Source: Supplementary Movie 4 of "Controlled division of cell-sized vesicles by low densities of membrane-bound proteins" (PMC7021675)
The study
The authors work with giant unilamellar vesicles (GUVs), cell-sized artificial lipid vesicles with no living cells involved. They bind His-tagged green fluorescent protein (GFP) to the outer side of the membrane and examine how this affects vesicle shape. The vesicles sit in a PDMS microfluidic chip with a main channel and dead-end side channels, into which they are loaded by centrifugation.

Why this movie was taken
It tests the chip itself. One dead-end channel (closed end at the top) opens into the main channel (bottom). GFP is shown in green over a grey image that appears to be transmitted light. GFP is being washed out, with main-channel flow at 5 µL/min. A GUV is trapped in the dead-end channel, and further GUVs were added to the main channel to visualise the flow. Single panel; the clock is in min:sec and runs from 00:00 to 05:18 over 268 frames, about 1.2 s apart on average. Scale bar 50 µm.

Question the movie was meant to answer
How does the GFP in the dead-end channel change during washout, and how do vesicles in the two channels behave under this flow?

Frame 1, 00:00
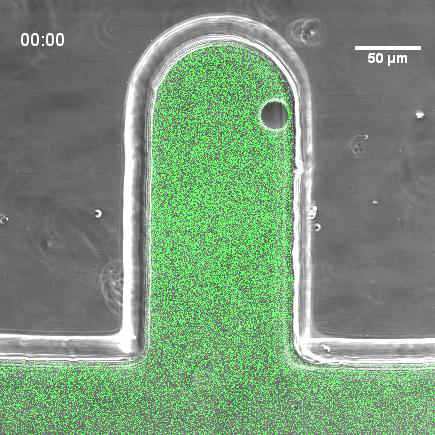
The system is a lipid vesicle sheltered in a blind-ended pocket beside a flowing channel, so its surroundings can be changed without sweeping it away. Fluid driven along the main channel should penetrate only a short way past the mouth, because the pocket has no outlet. Deeper in, solutes should exchange mainly by diffusion. A small protein like GFP diffuses at roughly 90 µm²/s in water, so clearing a pocket about 240 µm long should take minutes, whereas a vesicle about 20 µm across barely diffuses over that time. The washout tests whether this separation holds: protein leaves while the vesicle stays.

At the start, GFP fills the pocket right up to its closed end and equally along both side walls. Its signal drops by roughly a quarter toward the mouth and further in the main channel, so fresh buffer has probably begun diluting GFP there, although uneven illumination could contribute. The trapped GUV sits near the side wall toward the closed end, round and dark inside, showing that its membrane is intact and excludes GFP. The bright rim could be an optical halo, so it does not by itself show GFP bound to the membrane. One small dark object in the main channel may be a tracer GUV, but a single frame cannot show it moving.

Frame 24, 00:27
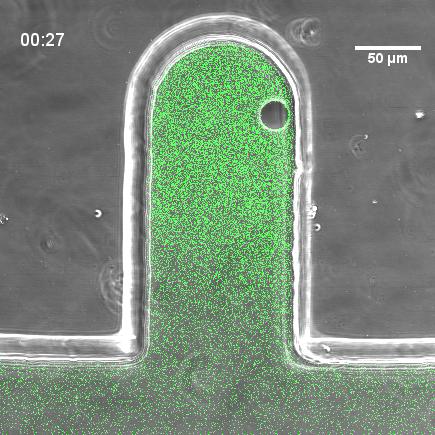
GFP is now leaving the pocket from its open end, as fresh buffer progressively lowers the concentration in the main channel, where the signal has fallen to about a third of its starting value. That decline supports the earlier suggestion that washout had begun. It is gradual rather than abrupt, probably because the incoming buffer front has been smeared by dispersion upstream.

A gradient has developed inside the pocket: GFP signal is down by half about 70 µm past the mouth, while the closed end remains as bright as before, so bleaching has been negligible. Free GFP can diffuse about 70 µm in 27 s, but diffusion alone, into a channel that still holds GFP, should bring the half-way point only about 20 µm in. Main-channel flow therefore probably dips into the mouth and flushes the outer pocket. The lopsided profile fits this: depletion reaches deeper along the wall opposite the trapped GUV, leaving GFP about 30% stronger on the GUV's side 60–80 µm in, although the two sides matched at the start.

The trapped GUV has barely moved and remains round and dark inside, so flow at its position is too weak to displace it visibly. It still sits in nearly undiluted GFP. In the main channel, a particle cluster seen at 00:18 has moved nearly 200 µm toward the GUV's side of the mouth by the next frame, probably carried at well over 100 µm/s.

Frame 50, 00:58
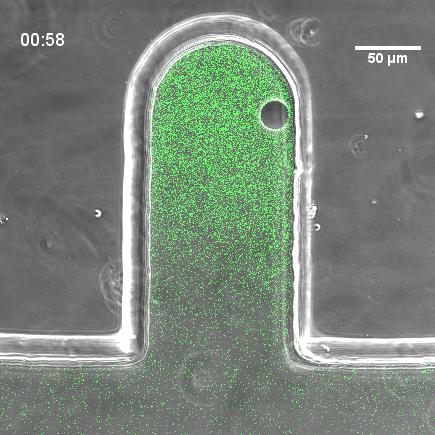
GFP keeps draining from the open end, and the depletion is working its way deeper. The half-signal point now lies roughly 110–115 µm past the mouth, compared with about 70 µm at 00:27. It moved faster and farther than diffusion from a still mouth predicts (about 50 µm by now), but about where it should be if flow keeps the outermost 50–60 µm flushed and diffusion works inward from there. The closed end has scarcely dimmed, because its GFP has the longest path out; this also limits bleaching to a few per cent per minute.

Near the mouth, GFP is now almost as scarce as in the main channel, which has itself cleared to about an eighth of its starting signal. The asymmetry has grown: about 60–100 µm in, GFP is roughly one and a half times as strong on the trapped GUV's side as on the opposite side. Particles in the main channel travel toward the GUV's side, so that wall is the downstream one; incoming buffer probably enters by the upstream corner and pushes remaining GFP toward the downstream wall.

The GUV stays in place, round and dark inside, so exchange has not measurably dragged or deformed it. At about 00:51 a small dark object just outside the mouth and a larger bright cluster farther out both jump downstream between consecutive frames, by about 80 and 180 µm. Flow near the pocket is therefore clearly slower than flow farther into the main channel.

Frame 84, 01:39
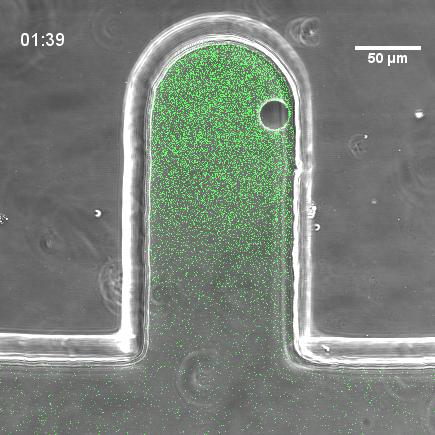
The closed end of the pocket is now losing GFP as well, because depletion that began at the mouth has spread through its whole length. GFP signal there is down by 20–25% since the start, and the half-signal point has moved to about 155 µm past the mouth. Diffusion from a still mouth, with the coefficient assumed earlier, would remove at most 15% from the blind end by now. The faster loss fits an outer pocket kept flushed by the main flow, which shortens the distance GFP must diffuse. Photobleaching is a poor explanation, since the closed end held its brightness for the first minute.

The side-to-side asymmetry persists: in the outer half of the pocket GFP remains roughly one and a half times as strong on the trapped GUV's side. Diffusion alone should level such a difference within tens of seconds, so something keeps renewing it, most likely buffer entering along the upstream wall.

The main channel is nearly clear. An elongated particle crosses it between 01:14 and 01:19, bowing toward the mouth as it passes at about 55 µm/s and swinging out again downstream. This shows streamlines bending toward the pocket. The trapped GUV stays round, dark inside and in place, so solute is leaving without measurable drag on the vesicle.

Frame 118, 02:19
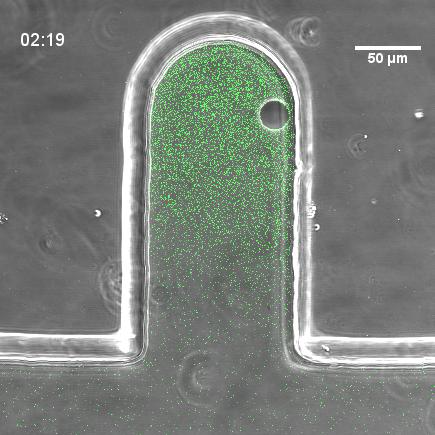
The pocket is shifting from an inward-spreading front to an overall decline, because depletion has already reached the blind end and there is no deeper reservoir to feed the profile. Between 01:39 and 02:19 GFP thins along the whole length, and the blind-end loss grows from 20–25% to about 40–45%. Diffusion from a still mouth predicts only about 25% by now, so GFP signal is leaving faster than that picture allows. A flushed outer pocket would account for much of the excess; weak signal may also disappear from the display sooner than the protein itself.

Flow into the mouth is now visible. From 01:55 to 01:59 a small dark particle enters by the upstream corner, crosses about 10 µm inside the mouth at roughly 35 µm/s and leaves by the downstream corner. From 02:04 to 02:07 a GFP-bright particle follows a similar shallow arc. These are probably tracer GUVs or aggregates. Neither circulates: the flow dips in and passes straight out, which matches the stronger GFP still held along the downstream wall, the trapped GUV's side.

The GUV keeps its position, size and dark interior, so its membrane remains a barrier to GFP while the bath around it dilutes. Its rim still does not demonstrate bound protein.

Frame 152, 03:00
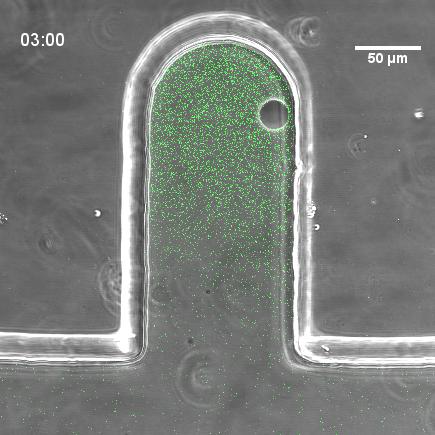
Main-channel flow visibly dips into the pocket, carrying particles through its outer quarter while GFP drains from the rest. A rod-shaped particle enters by the upstream corner at about 02:29, arcs to roughly 55 µm past the mouth and reaches the downstream side by 02:43, moving at only 6–7 µm/s. Two small round dark objects, probably tracer GUVs, enter the same way from about 02:54. At 03:00 one is near the top of its arc, about 53 µm in, and the other is following a shallower path. All move toward the trapped GUV's side. This is a through-going dip rather than a closed eddy, and it is far slower than flow in the channel.

Even at that speed, flow over these distances outruns GFP diffusion, so it keeps the outer pocket flushed and shortens GFP's diffusive path. GFP signal at the blind end has now fallen by about 55–60%, against 35% expected for diffusion from a still mouth. The protein thins around the trapped GUV as well, and remains stronger along the downstream wall.

No particle is seen deeper, and the trapped GUV, over 100 µm beyond the deepest arc, stays in place, round and dark inside.

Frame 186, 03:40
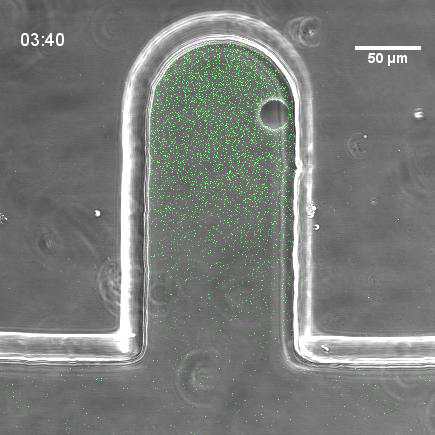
GFP keeps leaving the whole pocket, and the loss is now plain at the blind end, where about 65–70% of the signal has gone, compared with 55–60% at 03:00. It thins there and around the trapped GUV without a sharp front. GFP still grades from the closed end down to the mouth, because protein can exit only through the opening; uniform bleaching would not maintain that gradient. Diffusion from a still mouth predicts only about 45% loss by now, so the pocket behaves as though its diffusive part were shorter than its full length, though weak signal may also drop out of the display.

The two round dark objects that were inside the outer pocket at 03:00 complete their arcs: the deeper one reaches the downstream wall near the mouth by about 03:08, and the shallower one, which peaked about 22 µm in, leaves by the downstream corner at 03:12. Both take some 13–15 s to cross, at about 5–6 µm/s. Once outside, the second one is carried off along the main channel. Flow thus brings vesicle-sized particles in and removes them again without handing them to the deeper pocket.

The trapped GUV stays in place, round and dark inside. Its rim persists as the bath dims, but GFP signal only rises outward across the rim, with no peak at the membrane, which favours an optical halo.

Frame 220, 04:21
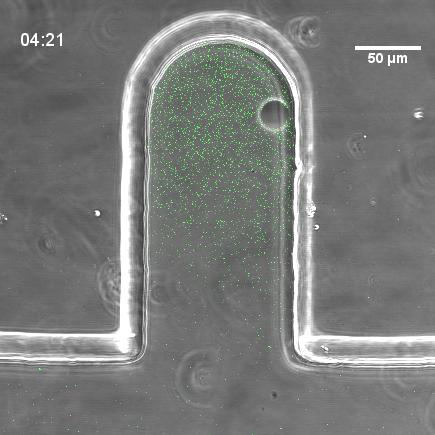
GFP is still draining from the whole pocket, and the loss is now obvious at every depth. It thins around the trapped GUV and at the blind end between 03:40 and 04:21, while roughly the outer 60 µm is almost empty. About a third of the remaining blind-end signal goes in this interval, taking the total loss to about 80%. Diffusion from a still mouth predicts about 15% for the interval and 55% in total. Flushing of the outer pocket accounts for part of the gap, but faint signal near the detection limit may also vanish faster than concentration really falls.

Tracer-like objects can be followed past the mouth, all toward the trapped GUV's side. A round dark one, probably a GUV, crosses the main channel from 03:52 to 04:02 at about 30 µm/s. From 04:02 another dips about 10 µm inside the mouth and leaves downstream, at roughly 20 µm/s. A third, from 04:11, passes slowly just outside the mouth and does not enter. At 04:15–04:18 a tiny GFP-bright particle crosses about 35 µm inside. How deep a particle goes therefore depends on the streamline it arrives on: those nearest the pocket's wall are diverted in, and those farther out pass by.

The trapped GUV stays in place, round and dark inside. No distinct GFP ring emerges as the bath dims, which favours an optical halo without excluding weakly bound GFP.

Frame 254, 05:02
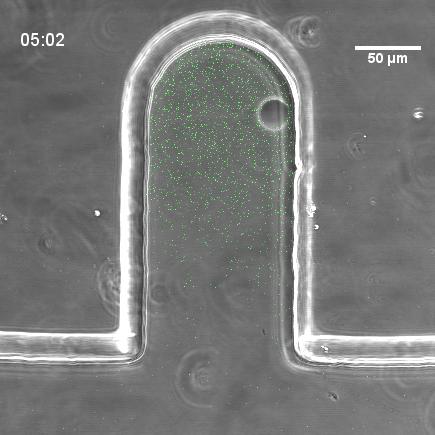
GFP keeps draining through the mouth, but the pocket is not yet clear after five minutes because the blind end can empty only along the pocket's length. Between 04:21 and 05:02 the protein thins at every depth, including around the trapped GUV, while the gradient toward the mouth persists. Blind-end signal again falls by about a third, leaving little more than a tenth of the start. This is a steady exponential decline with a time constant of about 1.7 min since 02:19, rather than the 4 min expected for diffusion along the full 240 µm. A flushed outer zone shortens the path, and loss of weak signal probably exaggerates the speed.

The flow dipping into the mouth is still running. A GFP-bright particle, too small to show its shape, arcs through the outer pocket between 04:24 and 04:33 and turns about 60 µm past the mouth, the deepest excursion seen. A slender dark particle enters by the upstream corner at 04:47, peaks about 45 µm in and is leaving on the downstream side at 05:02. Meanwhile a larger irregular one passes just outside the mouth at roughly 25 µm/s. Slow passage inside and fast passage outside at the same moment show how steeply the flow weakens with depth.

The trapped GUV remains in place, round and dark inside: solute exchanges around it without visible drag.

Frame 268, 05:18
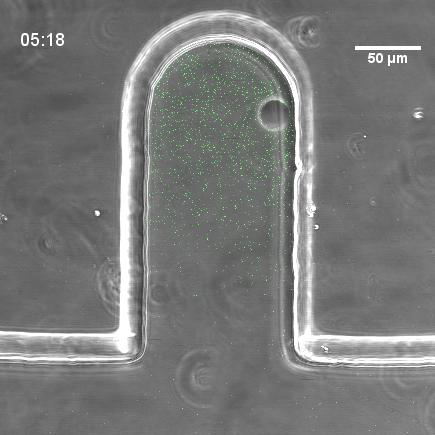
GFP is still leaving the pocket by the end. Over these last 16 s the blind-end signal falls by roughly 15% of what remained, in line with the decay time of about 1.7 min, but so small a change in so faint a signal is a weak test of the rate. The gradient survives, with most remaining GFP in the inner half and almost none near the mouth, and about 10% of the starting signal is left at the closed end. At this pace, 95% clearance there would take a little over one more minute; if faint GFP is dropping out of the display, true clearance is slower.

The slender dark particle just inside the mouth at 05:02 rounds the downstream corner and is in the main channel by 05:04, where it speeds up and is swept away. It entered, crossed and left the outer pocket in under 20 s, whereas the trapped GUV has held its place, round and dark inside, for over five minutes. The pocket thus exchanges protein over minutes while sheltering the vesicle from visible drag.

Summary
A blind-ended pocket exchanges solutes with a flowing channel while sheltering a lipid vesicle from visible drag. Main-channel flow dips into the mouth from the upstream corner, passes through the outer 10–60 µm and leaves by the downstream corner; farther in, GFP probably leaves mainly by diffusion. At 00:00 GFP fills the pocket to its closed end and is already weaker toward the main channel. Half the signal is gone about 70 µm past the mouth by 00:27, about 110–115 µm by 00:58 and about 155 µm by 01:39, while the closed end stays bright for the first minute. Then the whole pocket drains: the blind end has lost about 20–25% at 01:39, 55–60% at 03:00, 80% at 04:21 and 90% at 05:18. The trapped GUV stays round, dark inside and in place throughout. Small objects, probably tracer GUVs, aggregates or debris, pass the mouth at tens of µm/s or more, but drift through the outer pocket at only about 5–7 µm/s on the deeper arcs, and none goes deeper than about 60 µm.

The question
GFP clears from the mouth inward, and the closed end clears last; by 05:18 clearance is extensive but incomplete. Frames 00:00, 00:58, 03:00, 04:21 and 05:18 show this clearly. The trapped GUV keeps its position and shape in every frame, about 190 µm beyond the mouth. Main-channel objects all move the same way, toward the trapped GUV's side, and several can be followed across the mouth: shallow dips at 01:55–01:59 and 04:02–04:10, and deep arcs at 02:29–02:43, 02:54–03:12 and 04:47–05:04. The movie therefore answers the question well: flow reaches the outer quarter of the pocket and is not detectable at the GUV. Two limits remain. The tracers are too small to confirm as GUVs, and the clearance rate is approximate because faint signal may not scale with concentration.

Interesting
First, GFP signal clears about twice as fast as diffusion along the full 240 µm predicts (decay time about 1.7 rather than 4 min). Diffusion beyond a flushed zone 50–80 µm deep would explain most of this, and that is about as deep as particles are seen to go. Bleaching is unlikely to matter much, since the closed end did not dim in the first minute. Fairly sure of the flushing, less sure of the exact rate. Repeat at several flow speeds and with flow stopped after the channel is cleared.

Second, GFP stays stronger along the downstream wall, the GUV's side, from 00:27 to the end, although both sides matched at 00:00, so uneven illumination is not the cause. Diffusion should level it within tens of seconds, so buffer entering upstream and leaving downstream probably maintains it. Fairly sure. Reversing the flow should reverse the asymmetry.

Third, the GUV may be stuck to a surface. A free 20 µm sphere should wander roughly 4 µm along each axis in five minutes, yet it moves no more than about 1 µm. Wall drag or chance could explain this, so I am only moderately sure. If it is stuck, its stillness is weaker evidence for negligible flow. Track several GUVs in passivated pockets with flow on and off.

Fourth, the GUV shows no GFP ring or filling: signal rises smoothly outward across its rim at all times. Its membrane probably excludes GFP and holds little bound protein, but detection is poor. Fairly sure of exclusion, unsure about binding. Use confocal imaging with and without nickel-chelating lipid.

